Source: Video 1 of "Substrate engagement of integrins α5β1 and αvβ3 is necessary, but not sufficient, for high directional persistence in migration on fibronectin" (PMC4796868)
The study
The authors plate fibroblasts on surfaces coated with one of two extracellular matrix proteins, fibronectin (FN) or vitronectin (VN), and test how the coating and the integrins α5β1 and αvβ3 affect cell adhesion, shape and migration, without genetic manipulation of the integrins.

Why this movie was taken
It is part of the basic single-cell motility assay. Wild-type rat embryonic fibroblasts (REF52 line), unlabelled, are sparsely seeded on plastic dishes coated with 10 μg/ml FN (left panel) or 10 μg/ml VN (right panel), with no imposed gradient. Imaging is phase contrast with a 10x objective at 37 °C, so there are no fluorescent markers. The printed clock is hour:min; 00:00 is 4 hours after seeding and the movie ends at 16:00. The assay recorded images every 10 min; this file has 49 frames, so about 20 min per frame if evenly spaced. Scale bars 50 μm.

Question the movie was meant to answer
How do single fibroblasts move and change shape over 16 hours on each of the two coatings, and does their movement differ between them?

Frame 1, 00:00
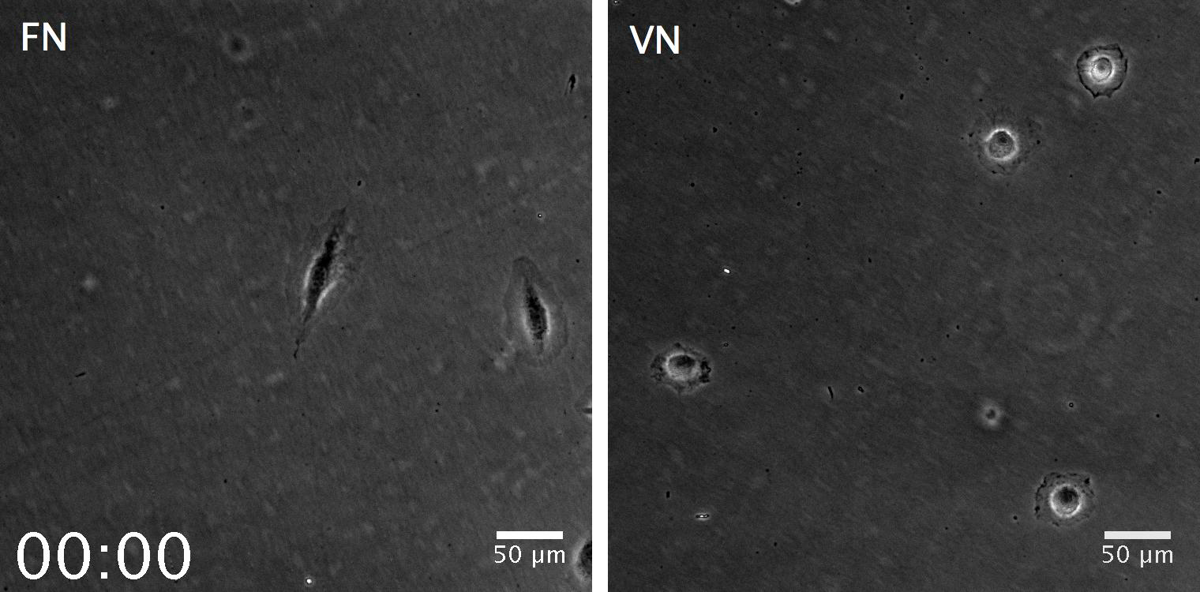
These fibroblasts crawl by gripping matrix through integrins, which couple the extracellular ligand to actin through talin and other adaptors. From other work, actin polymerisation pushes out a thin lamella, new adhesions anchor it, and myosin II pulls the body forward and peels off the rear. Net travel requires polarity, meaning a front that differs from the back. α5β1 binds mainly fibronectin, whereas αvβ3 binds vitronectin and also fibronectin, so changing the coating shifts which integrins engage without altering the genes. With no gradient imposed, any direction must come from the cells themselves.

Four hours after seeding, the two populations are already in different states. On FN, the two cells fully in view have flattened and elongated; the central one is a spindle roughly 120 μm long with a drawn-out tapering end, so it has broken symmetry, though a single frame cannot say which end leads. On VN, the cells have attached but remain radially symmetric, each with a thick, phase-bright rounded body ringed by a thin skirt of lamella. One skirt has a scalloped edge, probably membrane pulled inward between discrete adhesion points. The VN cells may simply be spreading more slowly, or they may be held in an unpolarised state; the coming hours should help distinguish these.

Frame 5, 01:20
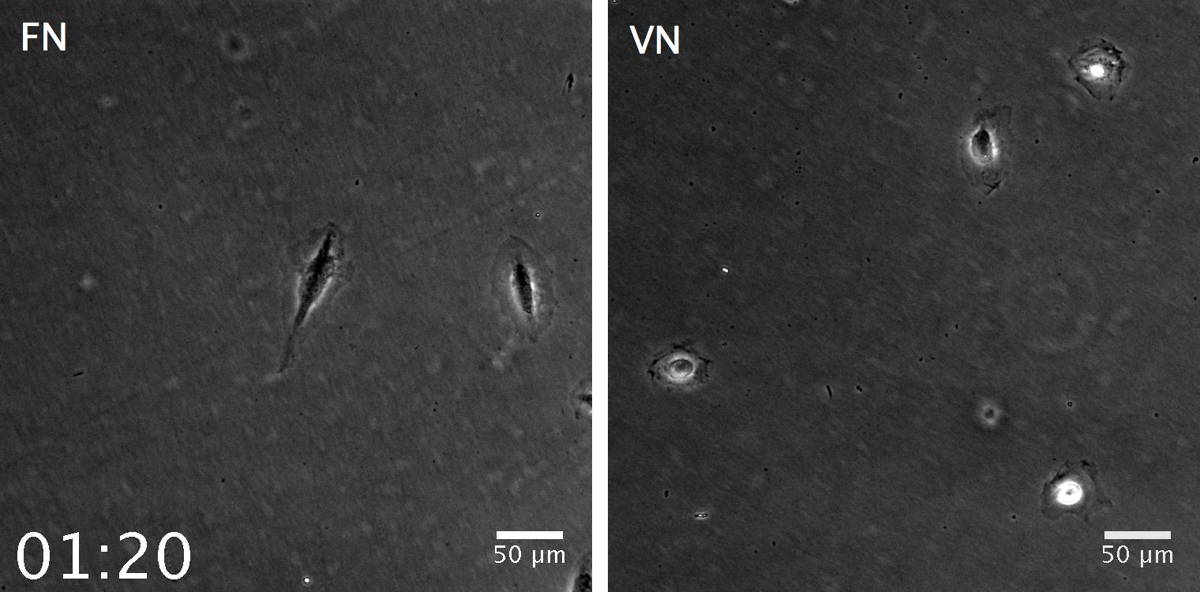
The cells on FN put their polarity to use during this interval. The right-hand FN cell moves about 20 μm along its long axis, with its broad lamella on the advancing side, as expected if actin-driven protrusion is matched by adhesion turnover behind. The central cell travels much less: its thin process first shortens, then extends again beyond its starting point as the opposite end draws back slightly. That process is therefore not simply a passive tail, and front and rear may still be competing.

On VN, one cell breaks symmetry. Its body narrows into a flattened spindle with lamellae at both ends, so VN does permit elongation, which favours delayed polarisation in at least this cell. The others stay compact. The upper and lower right-hand cells become rounder and much brighter, probably taller through cortical contraction, while their skirts remain attached but remodel into angular edges. They reshape in place with little net travel, suggesting that protrusions form without one becoming dominant.

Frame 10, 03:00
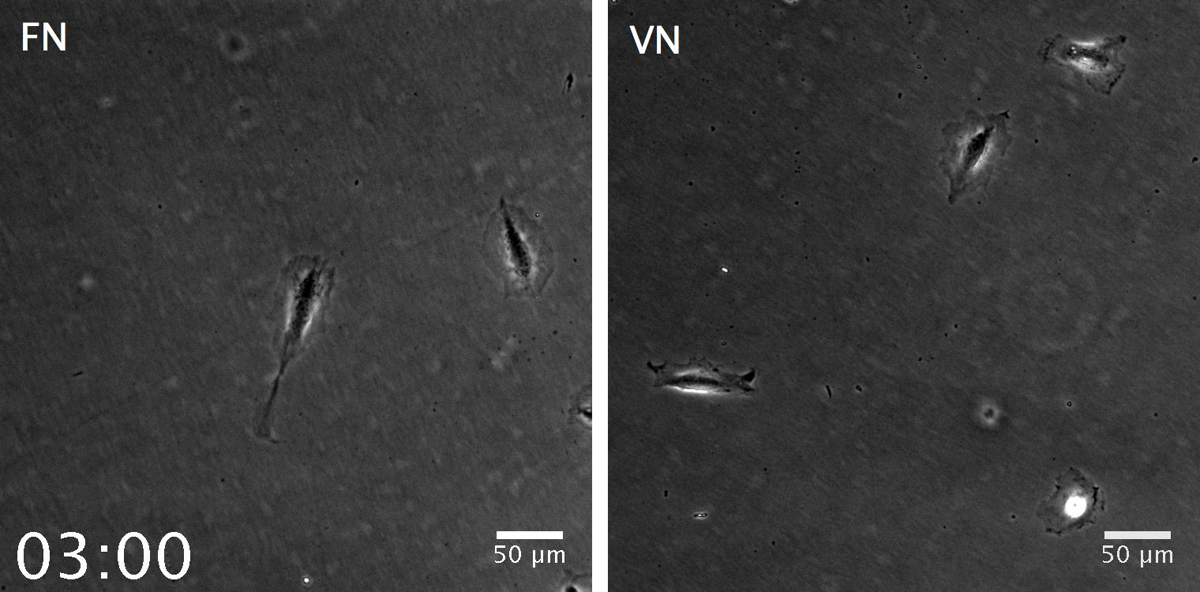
Delayed polarisation is now the better reading for most of the VN cells. The left-hand cell stays compact for about 40 minutes, then pushes out one end and within the next hour stretches into a spindle about 80 μm long. The upper right cell also flattens and elongates. Dark, thickened ends on these cells are probably ruffles, where protruding membrane folds back instead of anchoring. The earlier spindle keeps protruding around its margin and tilts its axis with little net travel, so elongation alone does not select a front. The lower right cell flattens briefly around 02:00, then rounds up again, so contraction probably still outcompetes spreading there.

On FN, the central cell's thin process advances about 45 μm and ends in a small fan while the opposite end withdraws, supporting an active, possibly leading, process. The right-hand cell gains about 30 μm, mostly before 02:20, then stalls. Its advancing end narrows as lamella persists behind, perhaps a weakening of its polarity.

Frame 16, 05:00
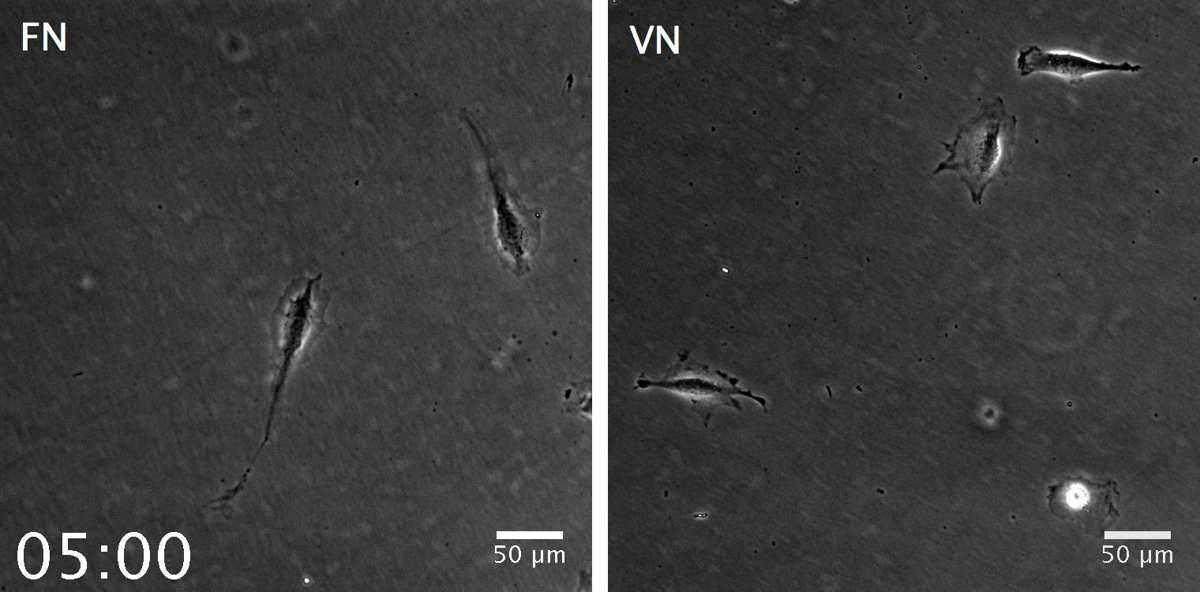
Leading processes now run well ahead of the cell bodies on FN, as expected if protrusion and anchorage at the tip outpace contraction and rear release. The central cell's process advances about 65 μm, ending in a small foot beyond a very thin stretch, while its body and rear follow by only 15-20 μm. The right-hand cell grows a new process from its narrow end after 03:20, gaining roughly 70 μm as its rear creeps the same way. Its earlier narrowing and stall was thus a pause, not a lasting loss of polarity.

On VN, I overstated delayed polarisation: elongation there is reversible. The upper central cell loses its spindle by 03:20, then sends out and withdraws points in several directions. The upper right cell rounds at 03:40, re-elongates, briefly gains a third arm, and ends as a spindle with one broadened end. The left cell shortens and stretches again, and the lower right stays mostly rounded. All barely travel, probably because competing protrusions do not stay anchored long enough for one to become dominant.

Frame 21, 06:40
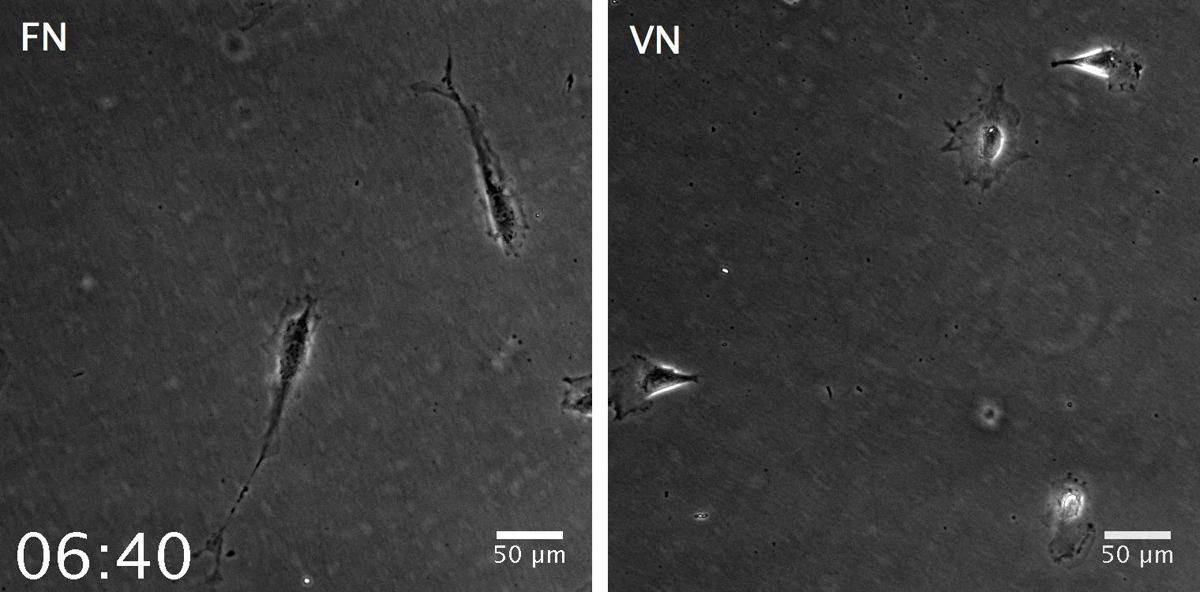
On VN, two cells now concentrate protrusion on one side, so competition between fronts can resolve there. The left cell stays a spindle until 05:40, then spreads a side lamella, pulls in its right end by about 50 μm and becomes a wedge, its body about 30 μm further left behind a broad ruffled front. The upper right cell stretches to roughly 120 μm, sprouts a lamella from its flank at 06:00, then shortens abruptly. Its broad side and thin tail reorient between 06:20 and 06:40, so this polarity is probably unstable. The upper central cell keeps throwing out points in place, while the lower right cell's lamella shifts around its body before it flattens, again without a lasting front.

On FN, direction persists. The central cell's tip gains about 55 μm, with body and rear following by about 20 μm. The right-hand process forks from 06:00, perhaps testing two anchorages, as its body creeps forward.

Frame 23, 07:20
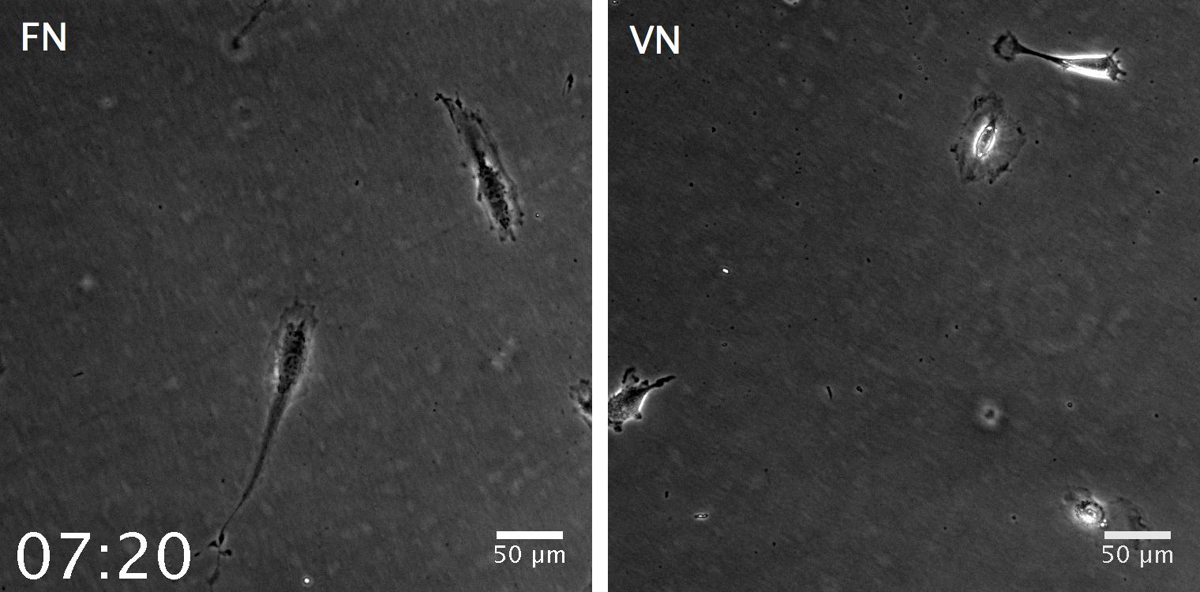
On FN, a fibroblast can abandon a front without losing its axis. The right-hand cell withdraws both arms of its fork, the longer one by about 35 μm and mostly after 07:00, while its rear creeps about 10 μm the same way. It shortens into a compact spindle, so neither anchorage won; probably both tips gave way under contraction. The central cell's body barely moves, but its beaded process becomes a smooth taper behind the foot, suggesting cytoplasm flowing in or rising tension.

On VN, the upper right cell confirms unstable polarity: it stretches both ways by 07:00, then its former tail keeps advancing and ends in a ruffled foot while its earlier broad side draws back about 30 μm. The body hardly shifts. The left cell instead pulls its tail in and moves its body about 30 μm more in the same direction, so VN does support sustained travel. The upper central cell replaces spikes with a smoother skirt in place, and the lower right rounds while its lamella shifts sideways.

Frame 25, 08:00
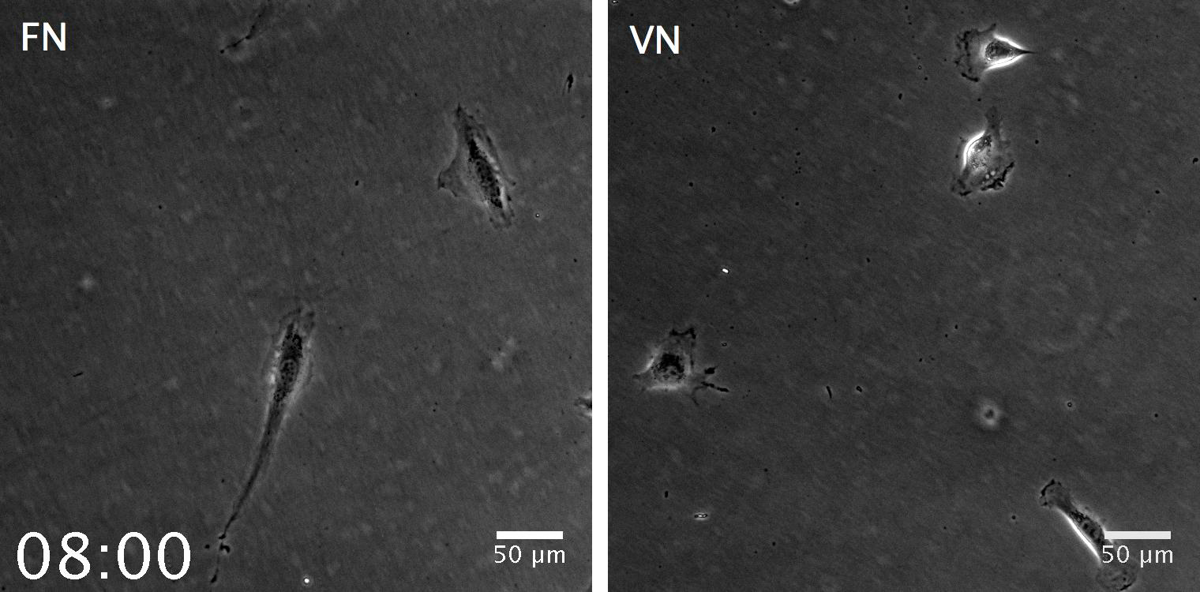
On VN, the fibroblasts can travel far once a rear lets go, but their direction is easily overturned. The upper right cell first broadens its foot, then after 07:40 its opposite end recoils by about 80 μm. Its front advances roughly 30 μm, and the body ends about 70 μm nearer that side. This suggests that rear adhesions had resisted contraction until they failed, converting stored tension into travel.

The left cell reverses, so I was too quick to call its travel sustained: its former tail extends about 50 μm, then mostly withdraws as the body shifts roughly 45 μm back and a new lamella spreads from its flank. The lower right cell finally stretches into a spindle about 95 μm long, while the upper central cell flattens and concentrates ruffles on one side, with little travel.

On FN, the right-hand cell pulls its narrow tip in further, fans out a side lamella and advances its body about 15 μm, probably establishing a replacement front. The central cell barely moves.

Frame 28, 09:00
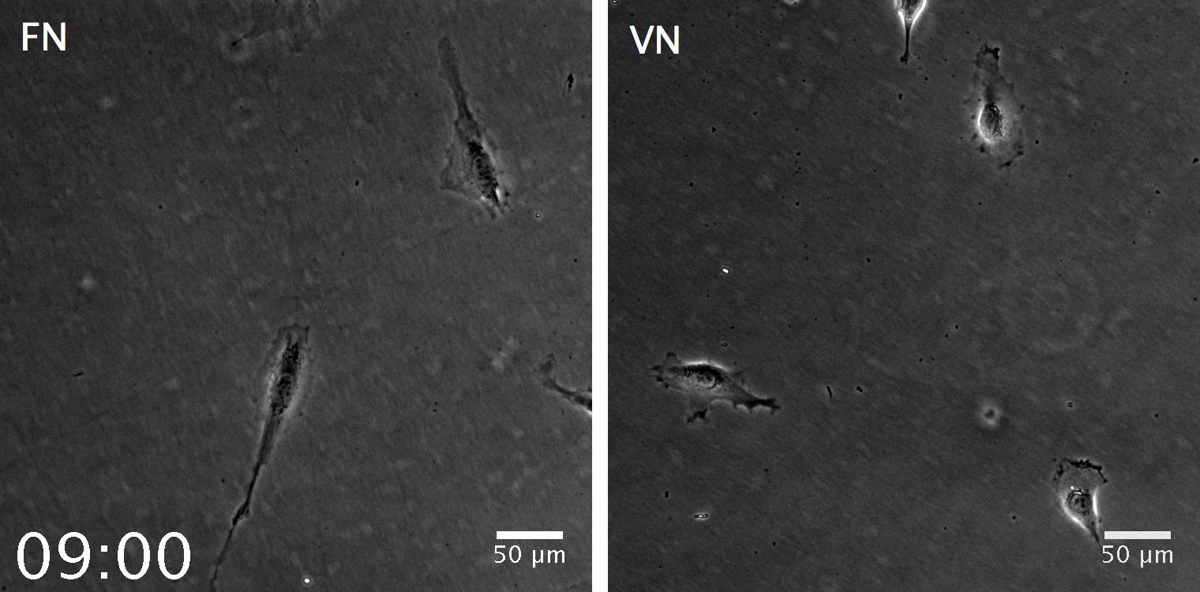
On VN, rear release again converts stored tension into movement, now in a second cell. The lower right spindle keeps its far end anchored until 08:40, then loses about 35-40 μm of that end by 09:00. Its body jumps roughly 20 μm toward a broad ruffled front, leaving a short tail. The uppermost cell moves at least 75 μm, first toward its ruffled side, then turning until it has mostly left view with a thin tail trailing.

Its neighbour dismantles the ruffled side I noted at 08:00: lamella spreads around the body, then concentrates at the opposite end, and the body follows by about 25 μm. The left cell stretches to roughly 95 μm with a third arm, so its fronts still compete.

On FN, the right-hand cell's side lamella did not become the front. Instead one end grows a slender process by about 50 μm, mostly after 08:20, while the body barely moves. The central cell's rear creeps about 10 μm; its process thins and swells locally, perhaps from moving cytoplasm.

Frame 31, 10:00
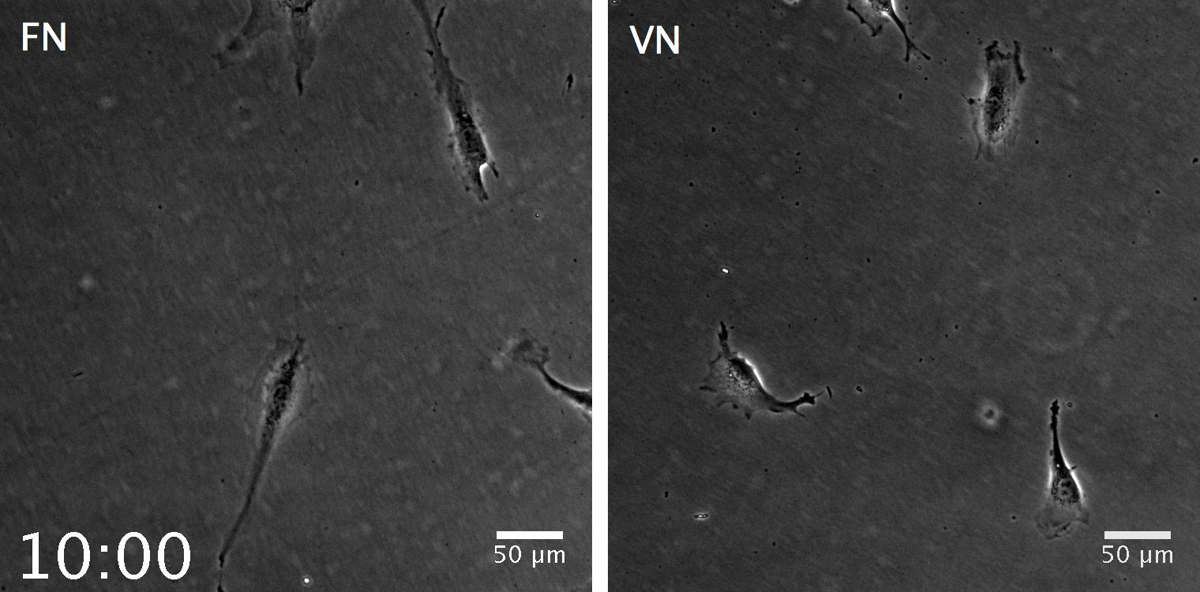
On VN, a fibroblast can swap its ends without its body going far. The lower right cell pulls in its tail by 09:20 and rounds up behind its broad front. That front keeps advancing, about 45 μm in all, but narrows into a slender process while a new lamella spreads about 20 μm from the opposite end. Losing the tail probably freed that margin to protrude again; whether the body will follow is not yet clear.

The left cell withdraws its far end and shifts its body about 30 μm behind the arm that reaches furthest, then raises a new process sideways. The uppermost cell's tail lengthens and forks before the cell partly re-enters view, so I was wrong to treat that end as simply trailing.

On FN, the right-hand cell's slender process proves to be a true front: it grows out of view, the side lamella disappears, and the body follows by about 20 μm, the rear by about 15. The central cell's process pushes past its old foot and out of view by 09:20, its rear creeping about 10 μm. By 10:00 that far end has thinned to a strand ending in a knob, perhaps a weakening anchorage.

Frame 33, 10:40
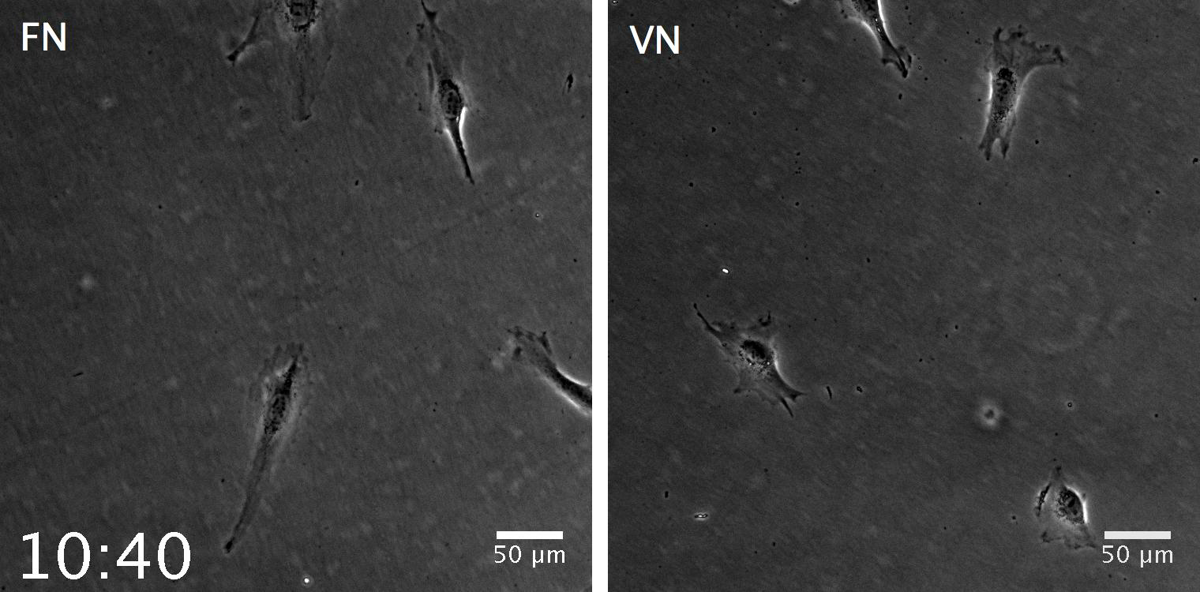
On VN, the lower right fibroblast completes its reversal. Its long slender process collapses by at least 60 μm by 10:20, while the opposite lamella spreads and the body rounds and shifts about 15-20 μm toward it. This answers the question left at 10:00: probably the process's adhesions gave way to contraction once the new margin held. By 10:40 that cell protrudes in several directions again, so the new polarity is already weakening. The left cell likewise replaces its side lamella, raising processes on the opposite flank as its longest arm pulls in about 15 μm. The cell nearest the top edge on the right stretches at both ends, then fans one into a broad front, its body following by roughly 15 μm.

On FN, the right-hand cell keeps direction: its body advances about 35-40 μm and its forked rear narrows into a single tail, as expected under tension. The central cell's tip instead gives way: having run out of view, it draws back at least 30 μm, to about where its foot stood at 08:00, as the process widens. This is a lost anchorage at the leading end rather than a reversal, because the body still creeps about 7 μm the same way.

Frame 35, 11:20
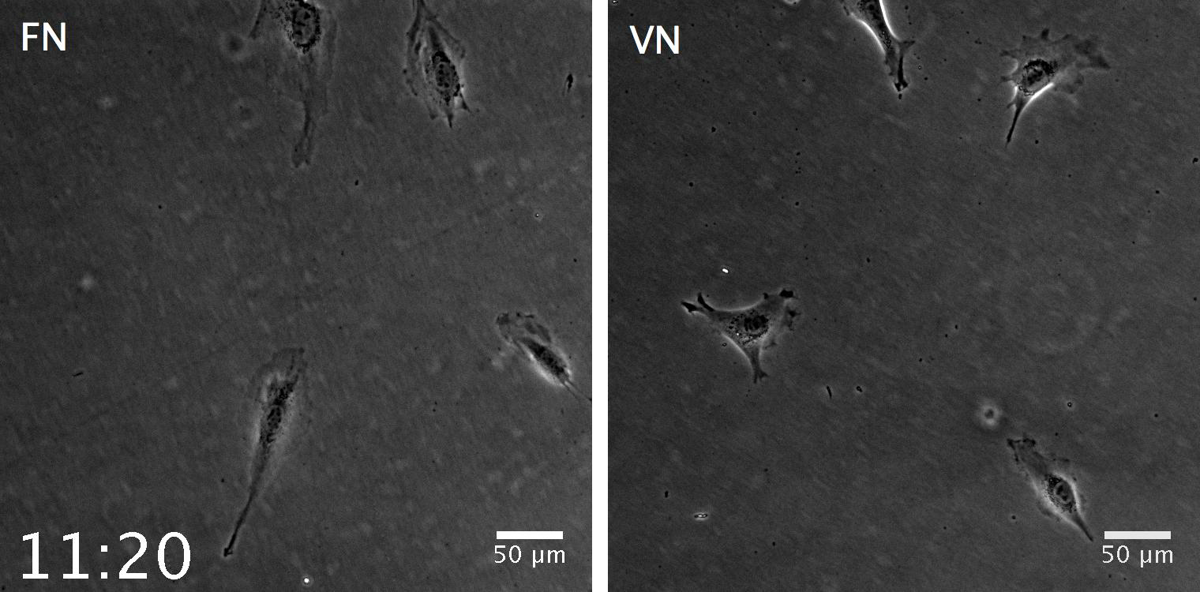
On both coatings, rears are now yielding to the fronts, which is how contraction becomes travel. On FN, the right-hand cell pulls in its tapered tail by about 45 μm, steadily rather than in one snap, as its body flattens and advances about 20 μm. This supports the tension I inferred at 10:40; rear adhesions are probably letting go progressively. A neighbour at the right edge draws its body some 30 μm up behind a broad lamella that gains far less. The central cell's process narrows again behind a small foot that holds its place, so its tip has stopped advancing, but its body still creeps about 10 μm toward it.

On VN, the cell near the top edge on the right keeps its front: its forked rear narrows to one thin tail while the body shifts about 30 μm. The lower right cell resolves its competing protrusions, first fanning out one lamella, then stretching into a spindle about 95 μm long. The left cell loses about 35 μm of one arm and its body moves about 25 μm toward the newer processes. Its three remaining arms, joined by concave edges, suggest tension between anchorages, so no single front has won.

